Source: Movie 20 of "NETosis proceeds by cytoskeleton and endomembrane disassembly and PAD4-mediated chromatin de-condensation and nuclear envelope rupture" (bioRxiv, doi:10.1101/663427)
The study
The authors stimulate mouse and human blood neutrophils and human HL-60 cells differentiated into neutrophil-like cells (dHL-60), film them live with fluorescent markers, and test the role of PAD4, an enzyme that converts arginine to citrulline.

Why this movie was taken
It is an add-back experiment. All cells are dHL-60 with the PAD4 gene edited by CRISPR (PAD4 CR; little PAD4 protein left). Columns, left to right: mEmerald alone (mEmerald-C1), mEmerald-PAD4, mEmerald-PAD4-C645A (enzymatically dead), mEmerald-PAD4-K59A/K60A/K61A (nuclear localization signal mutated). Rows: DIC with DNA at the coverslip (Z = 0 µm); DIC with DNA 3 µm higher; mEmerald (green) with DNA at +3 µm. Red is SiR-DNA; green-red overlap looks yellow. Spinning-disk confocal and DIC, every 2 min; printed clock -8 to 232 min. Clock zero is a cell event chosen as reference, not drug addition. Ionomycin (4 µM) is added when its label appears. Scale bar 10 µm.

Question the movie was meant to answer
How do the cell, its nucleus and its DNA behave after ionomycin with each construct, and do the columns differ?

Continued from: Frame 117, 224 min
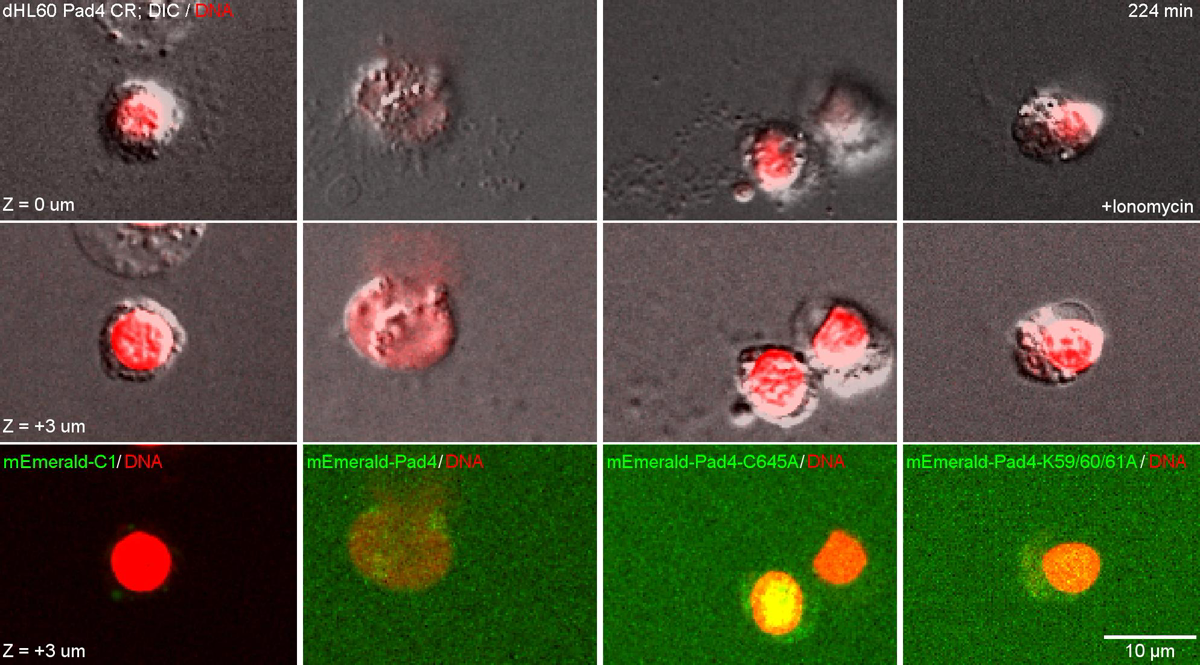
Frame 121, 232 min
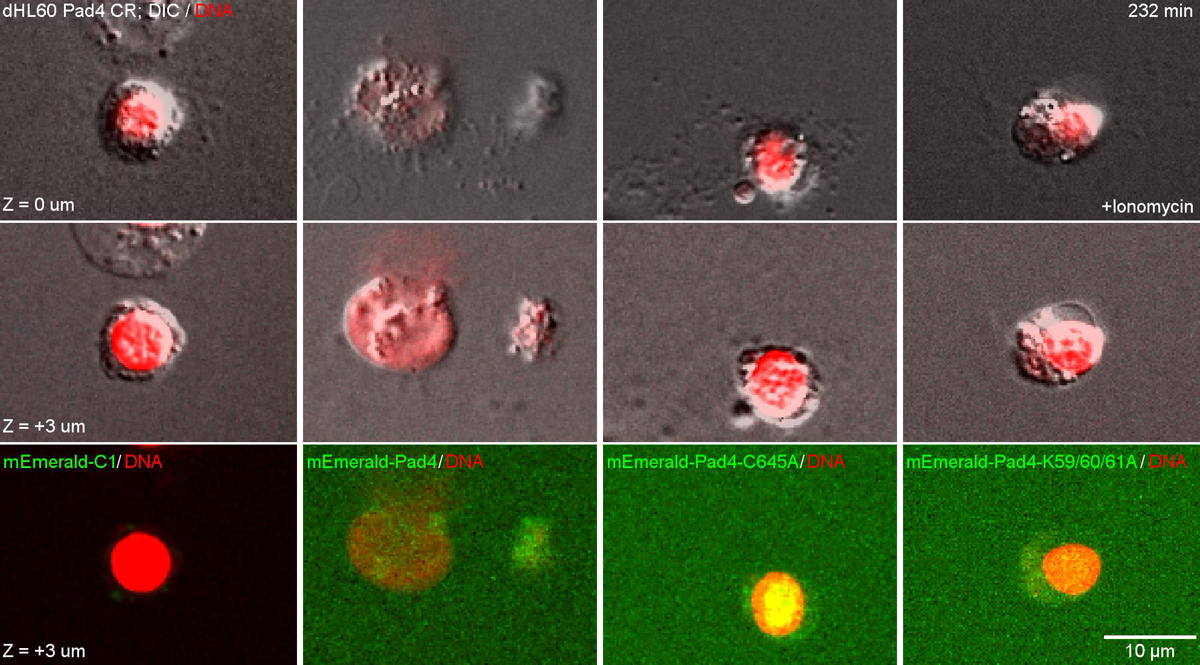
The PAD4 cell ends the movie with its released chromatin still spreading: the tethered lobe covers about 62 µm², more than three times its area at rupture, and has faded to about half its first brightness. The other nuclei stay compact, and C645A remains over its DNA.

The passing neighbours look mostly degenerate. Beside the C645A remnant, hazy DNA with compact balls at 226 min, then a round nucleus with small satellites at 228 min, favour pyknosis and fragmentation over the PAD4-independent decondensation I raised earlier. At 230 min another carries a thin, nearly DNA-free balloon, probably a large bleb. A granular K59A/K60A/K61A neighbour is bright in the mEmerald channel with only scattered DNA specks, either retained mutant or autofluorescence. A PAD4 neighbour at 228 min still has a compact nucleus.

Across the followed cells, ionomycin drives rounding, shedding and lysis without restored PAD4 activity, whereas chromatin opening and DNA release occur only with active, nuclear-targeted PAD4. That fits a need for both properties, but one cell per construct and unopened PAD4 neighbours leave it suggestive.

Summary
A neutrophil-like cell confines condensed chromatin behind its nuclear envelope, cytoskeleton and plasma membrane. Before ionomycin, these PAD4-edited cells crawl and deform their nuclei without releasing DNA. Once ionomycin is labelled (-2 min), they round up and leave small vesicles on the coverslip by 0 min. Calcium probably disrupts cortical actin and adhesion; the C645A cell rounds last, by 18–20 min.

The restored PAD4 cell diverges. Its PAD4 appears in the cytoplasm at 2 min, and its DNA footprint doubles from about 40 to 78 µm² between 10 and 20 min while losing texture, probably through histone citrullination. Between 20 and 22 min it loses most PAD4 signal and a DNA lobe escapes, consistent with plasma membrane rupture. The lobe then creeps outward for the rest of the movie.

The others apparently lyse soon after: C645A at 22–24 min, mEmerald-only at 24–26 min and K59A/K60A/K61A at 28–30 min. An attached mEmerald-only neighbour leaks earlier, mostly at 6–10 min. The three followed nuclei stay compact to 232 min, so lysis and chromatin opening are separable.

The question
The movie answers this partly. All four followed cells round and apparently lyse, but only the PAD4 cell decondenses and releases DNA (10–22 min; compare 10, 112 and 232 min). C645A enters the nucleus without opening chromatin, so nuclear PAD4 protein was not enough there. The K59A/K60A/K61A cell has plentiful cytoplasmic mutant at 10 min but keeps compact DNA, fitting a need for nuclear import, although some mutant may be nuclear. This supports requirements for both catalysis and nuclear targeting. However, it is one followed cell per construct, expression is unmatched and citrullination is not measured. Neighbours of unknown history include unopened PAD4 expressers, and smooth bodies with diffuse DNA haze pass in all four columns (66, 98, 122, 184 and 220 min), probably blebs or ghosts of degenerating cells.

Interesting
1. C645A stays over compact DNA for more than three hours after lysis, whereas most wild-type PAD4 and NLS mutant signal disappears. Inactive PAD4 may bind chromatin or be trapped by a persistent envelope. Retention is clear in this cell; its cause is unknown. Test with FRAP, lamin markers and extraction after controlled permeabilization.

2. PAD4 appears in the cytoplasm about 8–10 min before its DNA footprint starts to grow. In the study's Movie 18, mEmerald-tagged PAD4 and an NLS-mCherry reporter both rise outside the nucleus from about 13–15 min, so a general loss of nuclear retention fits better than export of PAD4 alone. I am moderately confident, since rounding changes the optical section and C645A shows a fainter cytoplasmic signal by 20 min. Test by 3D imaging of each construct with that reporter and a lamin marker.

3. The released DNA keeps spreading slowly: its tethered lobe grows from about 18 to 62 µm² between 22 and 230 min and halves in brightness, while total DNA signal in the plane changes by only about 10%. Swollen chromatin probably relaxes passively while entanglement or cytoskeletal remnants hold it; in primary human neutrophils, expansion is thought to become passive once swelling starts [PMC6138659]. The spread is clear, its mechanism a guess. Test with gentle flow, changes in salt, limited DNase, or actin and vimentin perturbation.

